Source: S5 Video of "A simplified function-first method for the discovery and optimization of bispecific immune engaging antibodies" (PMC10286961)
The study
The authors build a plasmid with exchangeable binding arms for making bispecific T-cell engagers (BiTEs), produce the proteins in HEK293T cells, and test the unpurified supernatants on T cells mixed with target cells.

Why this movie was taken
It is one of a set comparing BiTEs with different target-binding and CD3-binding arms on different target cells. Here, raw supernatant containing CD19-OKT3 BiTE (one arm for CD19, one for CD3) was added to 10,000 expanded primary human T cells (unlabelled) and 2,000 Raji cells (human B-cell line, CD19+) with a stable nuclear red fluorescent protein. Single panel: phase contrast (grey) overlaid with red fluorescence, from an Incucyte incubator microscope. Images hourly; printed clock from 0d 0h 0m to 2d 18h 0m. Scale bar 400 µm; field 0.94 x 0.64 mm. Target cell and BiTE are taken from the caption and file order; no label in the frames confirms them.

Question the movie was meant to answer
How do the number, position and appearance of red target cells and unlabelled cells change over time with this BiTE present?

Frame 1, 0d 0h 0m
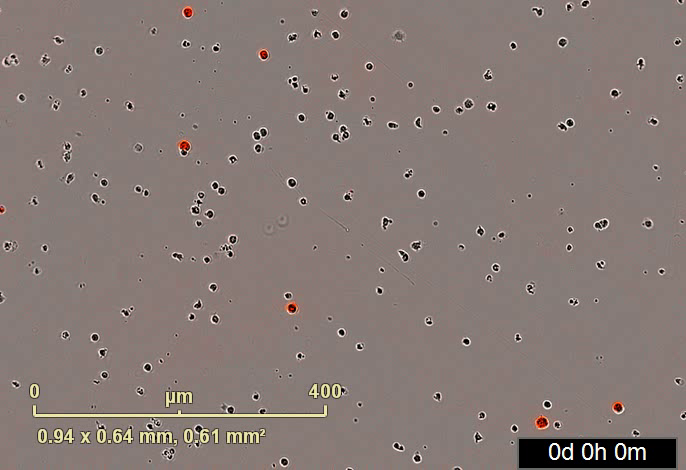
This is a co-culture of expanded primary human T cells and Raji B cells, with a CD19-OKT3 BiTE as the bridge between them. One arm should bind CD19 on Raji and the other CD3 on the T cell. In other work, such bridging clusters T-cell receptors at the contact and excludes the phosphatase CD45, so almost any T cell can signal without recognising a peptide-MHC. The T cell then releases perforin and granzymes into its target, makes cytokines such as IL-2, and may enlarge and divide. The Raji nuclear red protein marks the targets: division should add labelled nuclei, while death should shrink, fragment or extinguish them.

At time zero the cells look freshly settled and largely unengaged. Six clear Raji cells, plus a labelled object at the field edge, lie far apart, round and somewhat larger than most unlabelled cells. The T cells are scattered singly or in twos and threes; some are elongated or irregular, suggesting motility, and the smallest particles are probably debris. Unlabelled cells outnumber Raji well beyond the plated 5:1, probably from uneven settling. One Raji cell touches an unlabelled cell and others have close neighbours, but a single frame cannot separate BiTE-driven synapses from chance contact. With so few targets, each loss or division will weigh heavily.

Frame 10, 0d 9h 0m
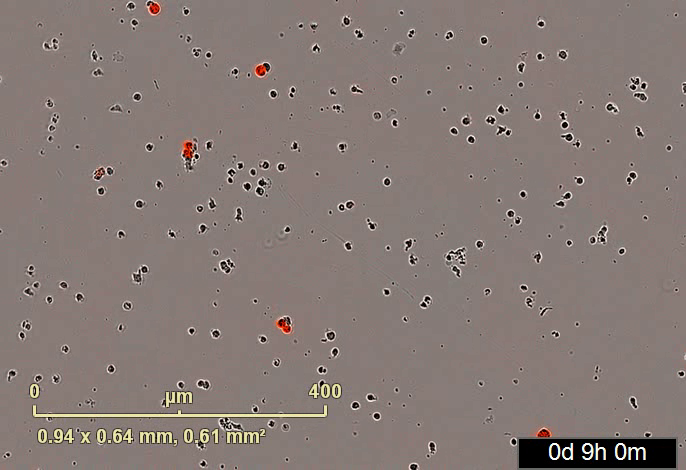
The T cells are now engaging Raji cells, but the targets have not been cleared. The Raji cell touched by one unlabelled cell at the start has several clustered against it by 2 h, and stays in contact, with changing partners, in the later frames. By 6 h a second Raji cell has entered nearby with its own T-cell group, and by 9 h the two appear joined in one cluster. Such persistence favours BiTE bridging over chance collision, though no control is shown. Many T cells look irregular or elongated at 6–8 h, consistent with crawling.

Outcomes differ between targets. A labelled object that came in from the edge is dim and granular from about 4 h, with T cells beside it at 9 h, probably a dying Raji cell. Another Raji cell becomes two labelled bodies between 4 and 6 h, probably by division, though an arrival or nuclear fragmentation is possible. One Raji cell drifted out of the field, so its loss is not killing.

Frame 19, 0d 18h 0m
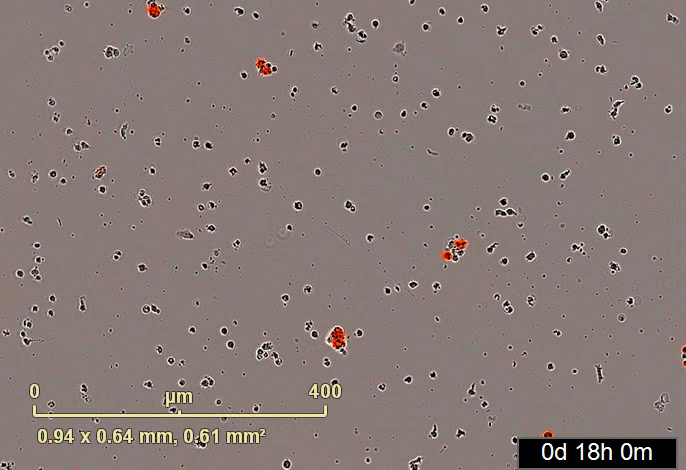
The T cells now hold nearly all visible Raji cells in lasting conjugates, yet 18 h of contact has not cleared them. The two-Raji cluster, probably the same one followed hour to hour, travels over 300 µm with its T cells attached. By 14 h it reaches an unlabelled group, where it remains nearby. Adhesion evidently survives this movement, whether T cells pull it or fluid carries it; BiTE bridging and integrins probably hold it together.

The lower Raji pair stays round, bright and similar in size through 16 h with T cells wedged between, which favours the earlier division reading over fragmentation. At 17 h many T cells, some spread, crowd against it, and by 18 h it is a compact, lobed mass. Another Raji cell becomes two labelled bodies by 10 h, probably by division; T cells then lodge between the two, which look irregular by 18 h. These late changes could be early apoptosis, crowding or overlap. The dim, granular object stays put, consistent with a corpse. Unlabelled cells show no obvious expansion, so T-cell proliferation is not yet evident.

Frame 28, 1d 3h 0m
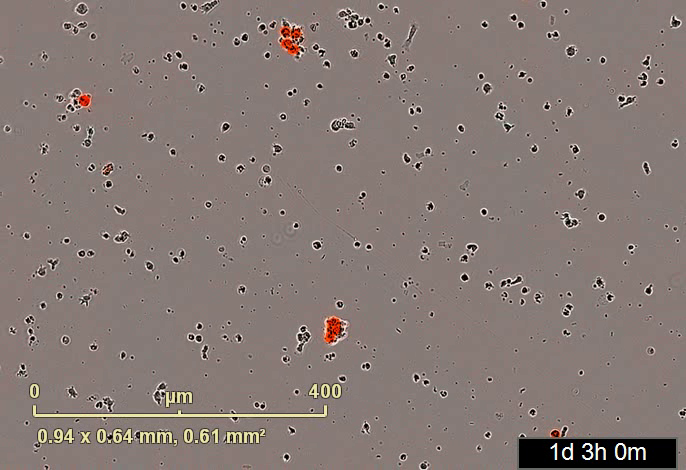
The T cells still hold the Raji cells in conjugates, and the biggest new group here forms when conjugates join. The travelling two-Raji conjugate leaves its place in the lower field and by 19 h lies below and to the right of the upper pair. By 20 h the two form one chain of labelled bodies with T cells along it. Its labelled area then stays roughly level to 27 h, when about four bright bodies remain, so fusion alone can explain this group. The bodies' survival weakens my earlier apoptosis reading.

The remaining lower conjugate shows two round Raji cells with T cells between them at 22–25 h. Its label rises by about three quarters in one hour at 26 h, with no neighbouring labelled group near enough to have joined, then falls back partly as it compacts at 27 h. Division is likely, with flattening and overlap also changing the area. Another Raji cell travels with its attached T cells, still bright.

Only the dim, granular object still looks dead. T cells may be too weakly activated, or too few per cluster, to deliver lethal hits. Unlabelled cells number about a third more than at the start, which could be T-cell division or drift into view. Labelled cells crossing the edges make raw counts unreliable.

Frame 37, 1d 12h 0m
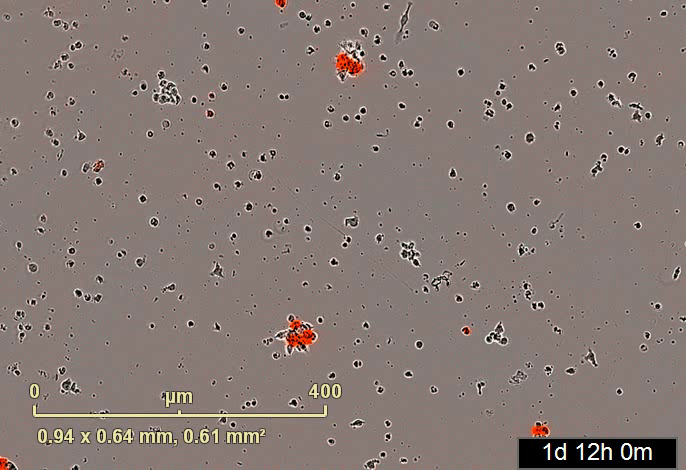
The T cells are aggregating more and have probably killed some small targets, while the larger Raji groups survive. The lower conjugate loosens by 32–34 h into about three labelled Raji cells with T cells lodged between them, so its earlier compact shape was not death. By 36 h they form a tighter group with more labelled area, and T cells radiate from its rim. Division is plausible, but regrouping or arrivals could contribute.

The best killing candidate is a labelled body already only about half the usual Raji size at 31 h. T cells grip it through 34 h; by 35 h it lies free beside their cluster, and by 36 h it is farther off, still compact. A second T-cell cluster carries a small labelled body from 30 h, and as the cluster moves away by 35 h two small, dim labelled bodies stay behind. Cytotoxic T cells elsewhere detach from dying targets; here the fatal contact itself was not seen. The upper-left Raji cell, bright among its T cells at 34 h within about 30 µm of the field edge, is gone by 35 h, so drift is likelier than killing.

Unlabelled clusters without Raji cells are larger, probably activated T cells adhering through LFA-1 and ICAM-1. Unlabelled cells number nearly half again the starting count, but drift into the field could explain this as well as proliferation.

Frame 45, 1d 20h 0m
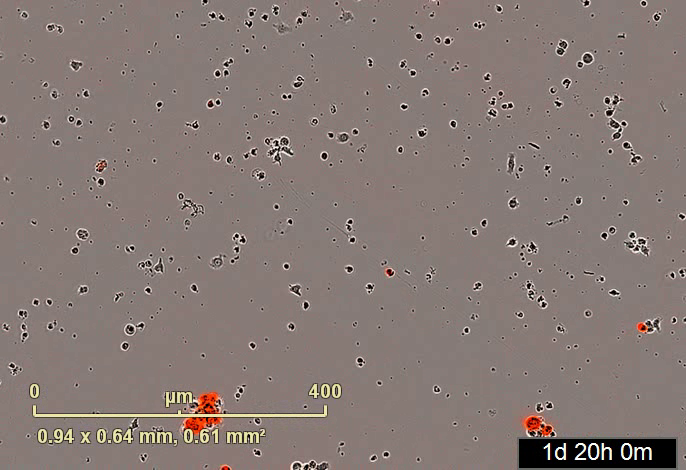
The T cells keep capturing Raji cells, but the main target group outlasts the contact and probably grows. The lower conjugate is compact at 37 h, then opens by 40–42 h into three large labelled lobes with T cells wedged between and around them. Three labelled bodies were already visible at 32–33 h, so over these hours the lobes have enlarged more than they have multiplied, unless each hides more than one Raji cell. At 43–44 h, having moved toward the lower edge with its T cells, the group is a larger, lobed labelled mass. Raji division fits, though flattening or a joining cluster could contribute. T cells inside the group may be too few or too weakly cytotoxic to stop it.

A single bright Raji cell near the right edge appears unattached at 41–43 h and has several T cells at its side by 44 h, so T cells can still bind late.

The small body released at 35 h drifts through the field, staying compact and undivided despite passing T cells. That strengthens the case for a dead Raji cell, although its killing was not seen. The upper conjugate crosses the edge still bright, so its loss is not death. Unlabelled cells do not increase further.

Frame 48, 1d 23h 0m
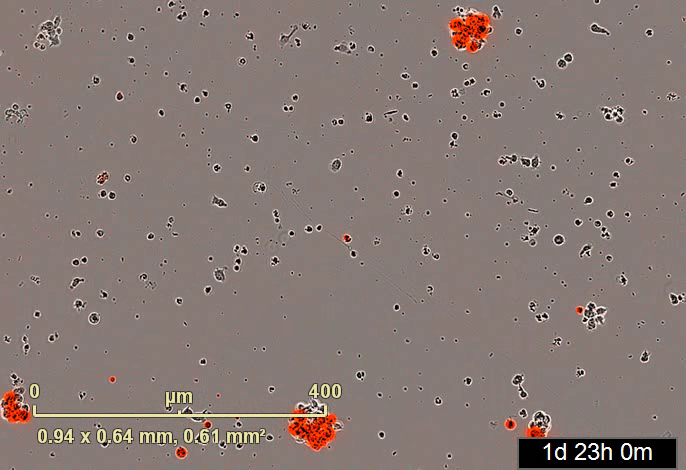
The T cells are now in two kinds of encounter: large Raji aggregates that persist, and isolated Raji cells that may be dying. A many-celled labelled aggregate with T cells at its rim enters across the upper edge at 45 h and stays bright through 47 h; another appears at the left edge by 47 h. These are arrivals, so the added label is not local division, but they suggest Raji growth nearby. The lower group also travels with its T cells and its visible label jumps by well over half between 46 and 47 h. That is too fast for division alone; spreading, rotation, a joining group or emergence from under the scale text is likelier. Its T cells shift from radiating below at 46 h to capping the top at 47 h. Interior Raji cells may be shielded from contact.

The lone Raji cell gripped by T cells at 44–45 h may be dying: a smaller, compact labelled body lies apart from a T-cell group at 46 h, and one sits beside a rosette at 47 h, though continuity is uncertain. Tiny labelled particles at 46–47 h, probably apoptotic fragments, support some killing, but their source is unseen.

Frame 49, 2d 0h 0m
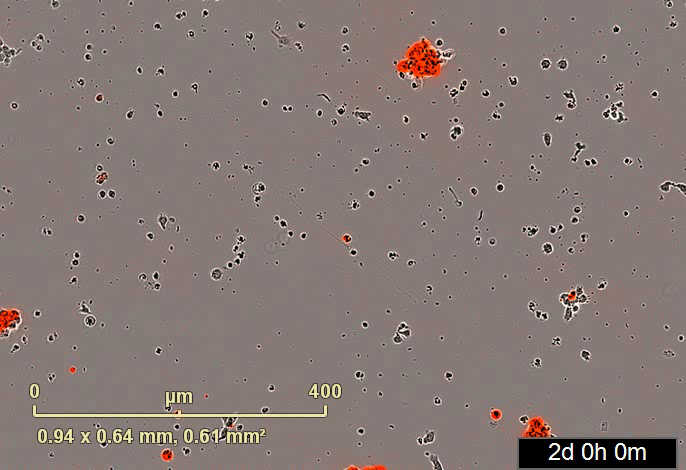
The T cells keep hold of one small Raji target while the large Raji aggregates persist. Beside the right-hand rosette, the compact labelled body at its rim at 47 h appears drawn among the T cells by 48 h, assuming it is the same body, and now looks irregular. That favours continued gripping over release after a kill. It may be dying, but overlapping T cells could also mask its outline.

The upper aggregate stays bright and cohesive while moving roughly 75–80 µm, with T cells now along its side and lower rim, some of them spread. Contact at the rim may leave interior Raji cells unreached. The lower central aggregate has probably slid across the bottom edge, so its missing label is not killing. The dim, granular corpse and a small labelled body in mid-field stay put, so the field itself has not shifted; the aggregates are loosely attached and carried by fluid or pulled by cells. T cells still show no clear expansion.

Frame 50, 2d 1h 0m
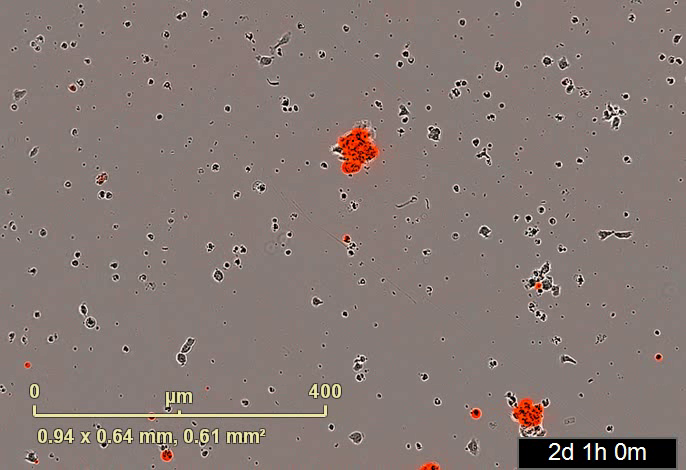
The T cells keep gripping Raji cells, but the bulk of the Raji label survives in aggregates. The upper aggregate, taken as the same one, moves about 150 µm, roughly twice the previous hour's shift, yet stays bright and similar in area. Its T cells now sit at the top and left, and a rounded Raji lobe bulges below. Adhesion evidently survives transport, while rim-bound T cells may leave the interior unreached.

In the right-hand rosette, the labelled target is again small and compact, surrounded by large, irregular T cells. Continued engagement is clear; a shrunken, dying nucleus is plausible, but partial masking remains possible.

The rosette and several small labelled bodies also shift leftward while the corpse and many unlabelled cells stay put, which favours fluid carrying loosely attached cells. The left-edge aggregate has probably drifted out, so its disappearance is not killing. The stationary mid-field labelled body gains a closer T-cell contact but no visible change. T cells show no clear expansion.

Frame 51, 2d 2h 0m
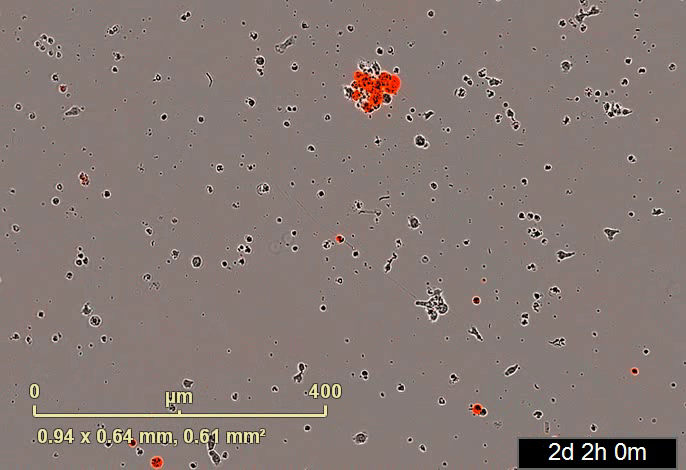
The T cells now sit within the upper Raji aggregate as well as around it, yet most of its nuclear label stays bright. After moving another 85 µm or so, the aggregate looks more open, with unlabelled cells wedged into gaps along its left and lower sides. T-cell entry, rotation or loosening of the Raji cells could each explain this. It weakens my earlier suggestion that T cells contact only the rim.

The right-hand rosette has probably drifted about 150 µm left and no longer shows a labelled target. A compact, dim, dark-rimmed labelled body and a tinier one lie nearby, consistent with release of a dying Raji cell and a fragment. Chance arrivals or a hidden nucleus remain possible.

The lone Raji cell in the lower field gains closely apposed unlabelled cells, probably new T-cell contact. The adjacent aggregate is gone, more likely drifted out than killed within an hour.

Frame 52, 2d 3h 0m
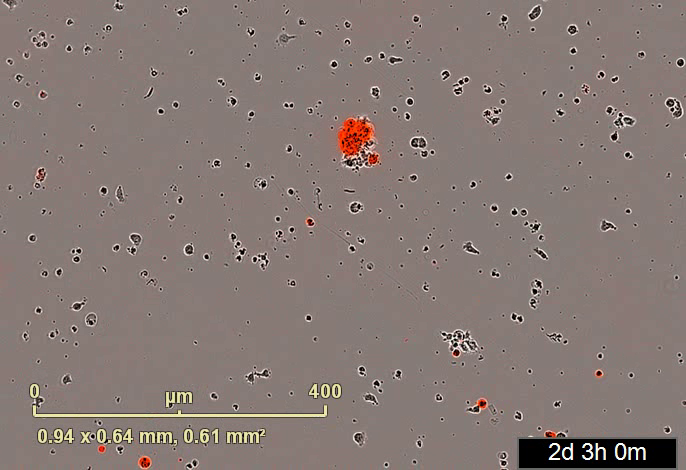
The T cells have regrouped to one side of the upper Raji aggregate, which remains bright. After moving about 80 µm, the Raji cells form a compact, lobed mass, with most T cells packed below it and one smaller Raji cell held at their outer edge. The looser arrangement an hour ago was therefore reversible and was not the start of breakup. T cells may have crawled out of the gaps, or the cluster may have rolled so that they are now hidden.

The T-cell rosette has moved down and now has a small, compact labelled body at its rim. If this is the dark-rimmed body seen nearby, the T cells have caught it again or never lost it, which weakens my release reading.

The granular corpse and the mid-field labelled body have now shifted by roughly 60 and 45 µm, so neither is a fixed landmark; the latter has also left its T-cell neighbour, so that contact was brief. A labelled group has arrived at the lower edge. T cells still show no clear expansion.

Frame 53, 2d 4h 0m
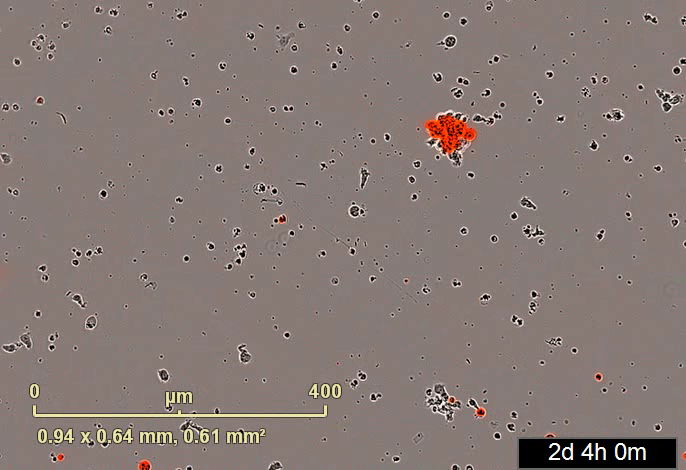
The T cells still surround the upper Raji aggregate without visibly reducing its label. As the aggregate moves about 130 µm toward the right, reversing its earlier leftward drift, it changes from a compact mass with T cells packed below into a broader, several-lobed one with T cells along its top, lower flanks and tip. Rolling or T-cell crawling could redistribute them. The Raji cell held at the outer edge may now be the round lobe on the right. The spread of label probably reflects rearrangement, since one hour is short for much growth.

The T-cell rosette has moved about 80 µm down, and its labelled body now sits smaller and partly hidden among the T cells. This favours continued gripping of a dying target, though masking remains possible. The lone Raji cell nearby stays bright, with a tapered T cell touching it.

The mid-field labelled body looks irregular beside a new small neighbour, consistent with a dying cell. The granular corpse is no longer where it was, probably carried away. T cells show no clear expansion.

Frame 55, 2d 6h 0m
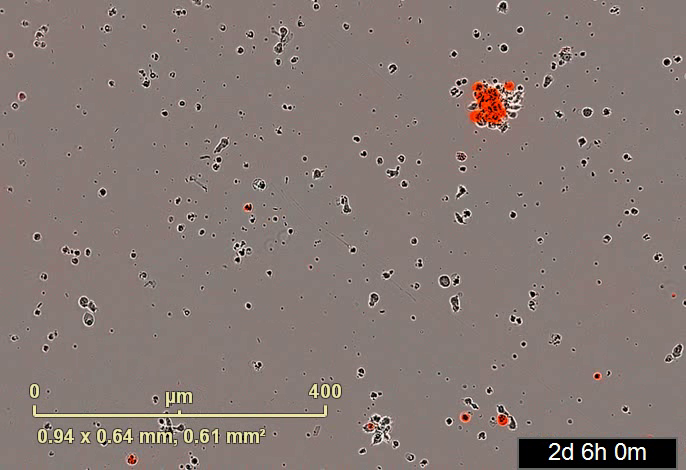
The T cells are reshaping the upper Raji aggregate without clearing it, while a lone Raji cell collapses elsewhere. In the lower field, a large, round, bright Raji cell still intact at 53 h is shrunken, dim and granular by 54 h, with about half its labelled area. It has moved under 20 µm, so this is almost certainly the same cell, and such a quick collapse fits apoptosis. An unlabelled cell touched it at 49 h, but at 53–54 h the nearest T-cell cluster lies some 50–70 µm away, so a T-cell hit is possible, not shown.

The upper aggregate rounds up at 53 h with T cells around it. By 54 h, after moving about 55 µm, it has several Raji lobes, most T cells packed on its right, and one labelled cell set off among them. A dim, granular labelled cell touching its lower edge at 53 h stays put as the aggregate moves off. This fits a dying Raji cell losing adhesion, though it could be an existing corpse carried here.

The T-cell rosette keeps its labelled body through moves up and then down. The body is small and central at 53 h, then larger at the rim at 54 h, so its earlier shrinkage was partly masking and weaker evidence of death than I suggested. Nearby, one Raji cell appears to lose its T-cell contact by 54 h while another keeps its own. The mid-field labelled body drifts, still compact.

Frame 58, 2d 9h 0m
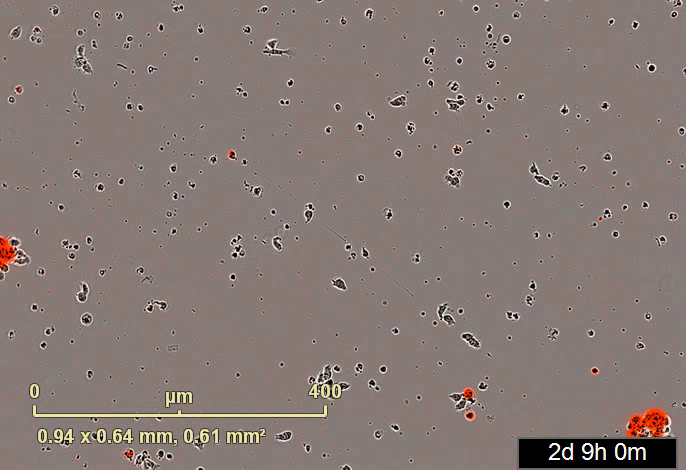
The T cells are linking scattered Raji cells into small conjugates, while large Raji aggregates still survive. The two neighbouring Raji cells in the lower field come together by 56 h beside shared T cells and stay round and bright at 57 h, so capture has not yet become visible killing.

The upper aggregate is gone by 55 h with no labelled debris left behind, so it probably drifted out. Other bright aggregates reach the left and lower-right edges by 57 h. The latter sits where a lone Raji cell had been for two hours and may have absorbed it.

The dim, granular cell barely moves for three hours; unlabelled cells touch it at 55 h and leave by 56 h, consistent with a corpse. The T-cell rosette keeps its small target through 56 h. At 57 h a similar cluster nearby shows no label, but its identity is uncertain. Several T cells now look large and elongated, probably activated and crawling, without clear expansion.

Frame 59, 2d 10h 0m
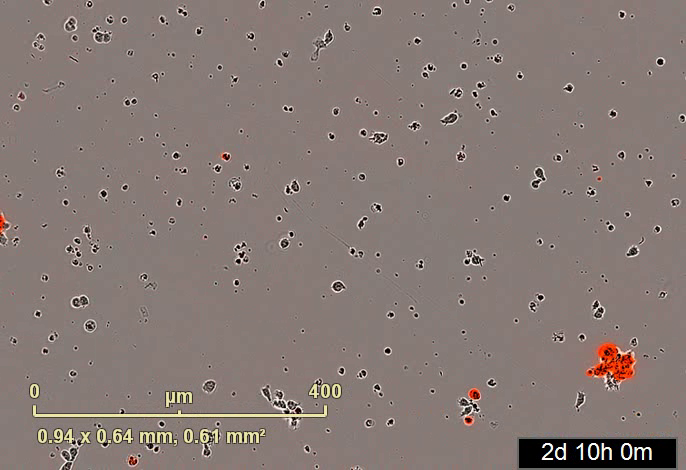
The T cells stay attached to the lower-right Raji aggregate as it moves, and the aggregate has probably picked up another target. Taken as the same group, it moves about 90 µm up and to the left, and a small labelled body now sits at its left tip, almost exactly where a lone, compact labelled cell was an hour ago. Collision and adhesion explain this better than division. The Raji cells have rearranged from a rounded mass into several bright lobes, with most visible T cells gathered below. The clock had hidden part of the group, so its greater visible area is not evidence of growth, and its irregular outline alone does not show death.

The small conjugate keeps both Raji cells round and bright, with T cells lodged between them, so at least two hours of shared contact has produced no visible killing. The left-edge aggregate has mostly slid out of the field. The mid-field labelled body remains compact, and T cells show no clear expansion.

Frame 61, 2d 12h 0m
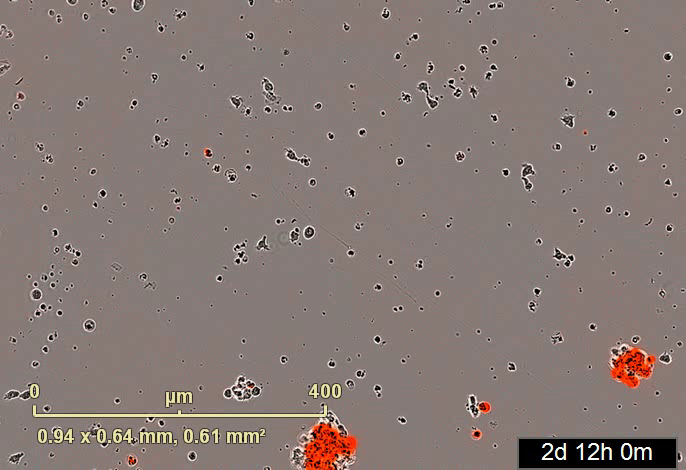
The T cells have let go of one Raji cell while holding its partner. They grip both Raji cells at 59 h, but by 60 h they sit beside only the upper one, and the lower has moved clear of the main T-cell group. It stays round and labelled, with perhaps one small unlabelled neighbour, so engagement can end without visible killing.

The right-hand aggregate moves slightly left, then about 45 µm right. Its T cells appear at the lower right at 59 h but mainly at the upper left by 60 h, so rolling or crawling again redistributes contacts while the Raji label stays bright. A large Raji aggregate with many T cells at its rim enters across the bottom edge; this is arrival, not local growth.

A lower T-cell cluster becomes a rounder rosette holding small, dim labelled specks. These may be remnants of a killed Raji cell, or a target partly masked. The granular labelled cell below it is the Raji cell that collapsed at 54 h. It barely moves and has since lost about a third of its remaining label, as a corpse leaking or degrading the nuclear protein would.

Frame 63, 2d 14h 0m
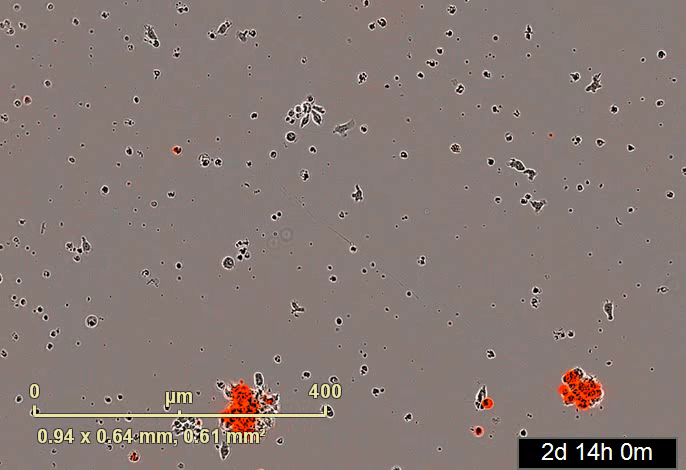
The T cells keep hold of both Raji aggregates while shifting around them, and the label persists. On the right-hand aggregate, which moves about 25 then 55 µm, mostly leftward, visible T cells are at the upper left at 60 h but line the top and right by 62 h. The bottom-edge aggregate travels about 60 µm left, then about 80 µm up and left into full view. Its T cells go from upper left at 61 h to mainly the right, and its Raji mass looks narrower; rolling or tighter packing explains this better than sudden killing.

In the small conjugate, T cells flank the upper Raji cell at 61 h, then an elongated one lies along it at 62 h. Its bright, round target survives this renewed contact. The detached partner remains round but dimmer, so delayed injury is possible.

The speck-bearing rosette probably drifts beside the large aggregate, where overlay text hides any label. Elsewhere, T cells form a radiating cluster without visible Raji, suggesting T-cell–T-cell adhesion.

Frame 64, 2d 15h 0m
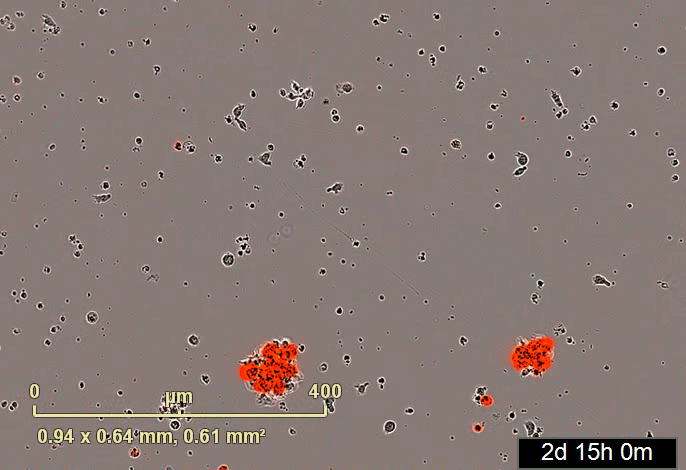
The T cells still cling to both Raji aggregates, which keep their bright label as they move in different directions. The left one travels about 60 µm up and right, opening from a narrow mass into a broad rosette of Raji lobes. Its T cells, mostly on the right an hour ago, now sit below and in the clefts. This supports rolling or packing rather than killing as the cause of the earlier narrowing; one hour is too short for much growth, and the scale bar had hidden part of it. The right one moves about 80 µm up and left, stopping beside an unlabelled group that was already there, a possible new contact.

The speck-bearing rosette stays behind as the left aggregate leaves, so the two were probably only neighbours.

In the small conjugate, the elongated T cell gives way to a compact group, yet its target stays round and bright. The detached partner remains dimmer but intact. The mid-field labelled body gains a touching unlabelled cell without visibly changing.

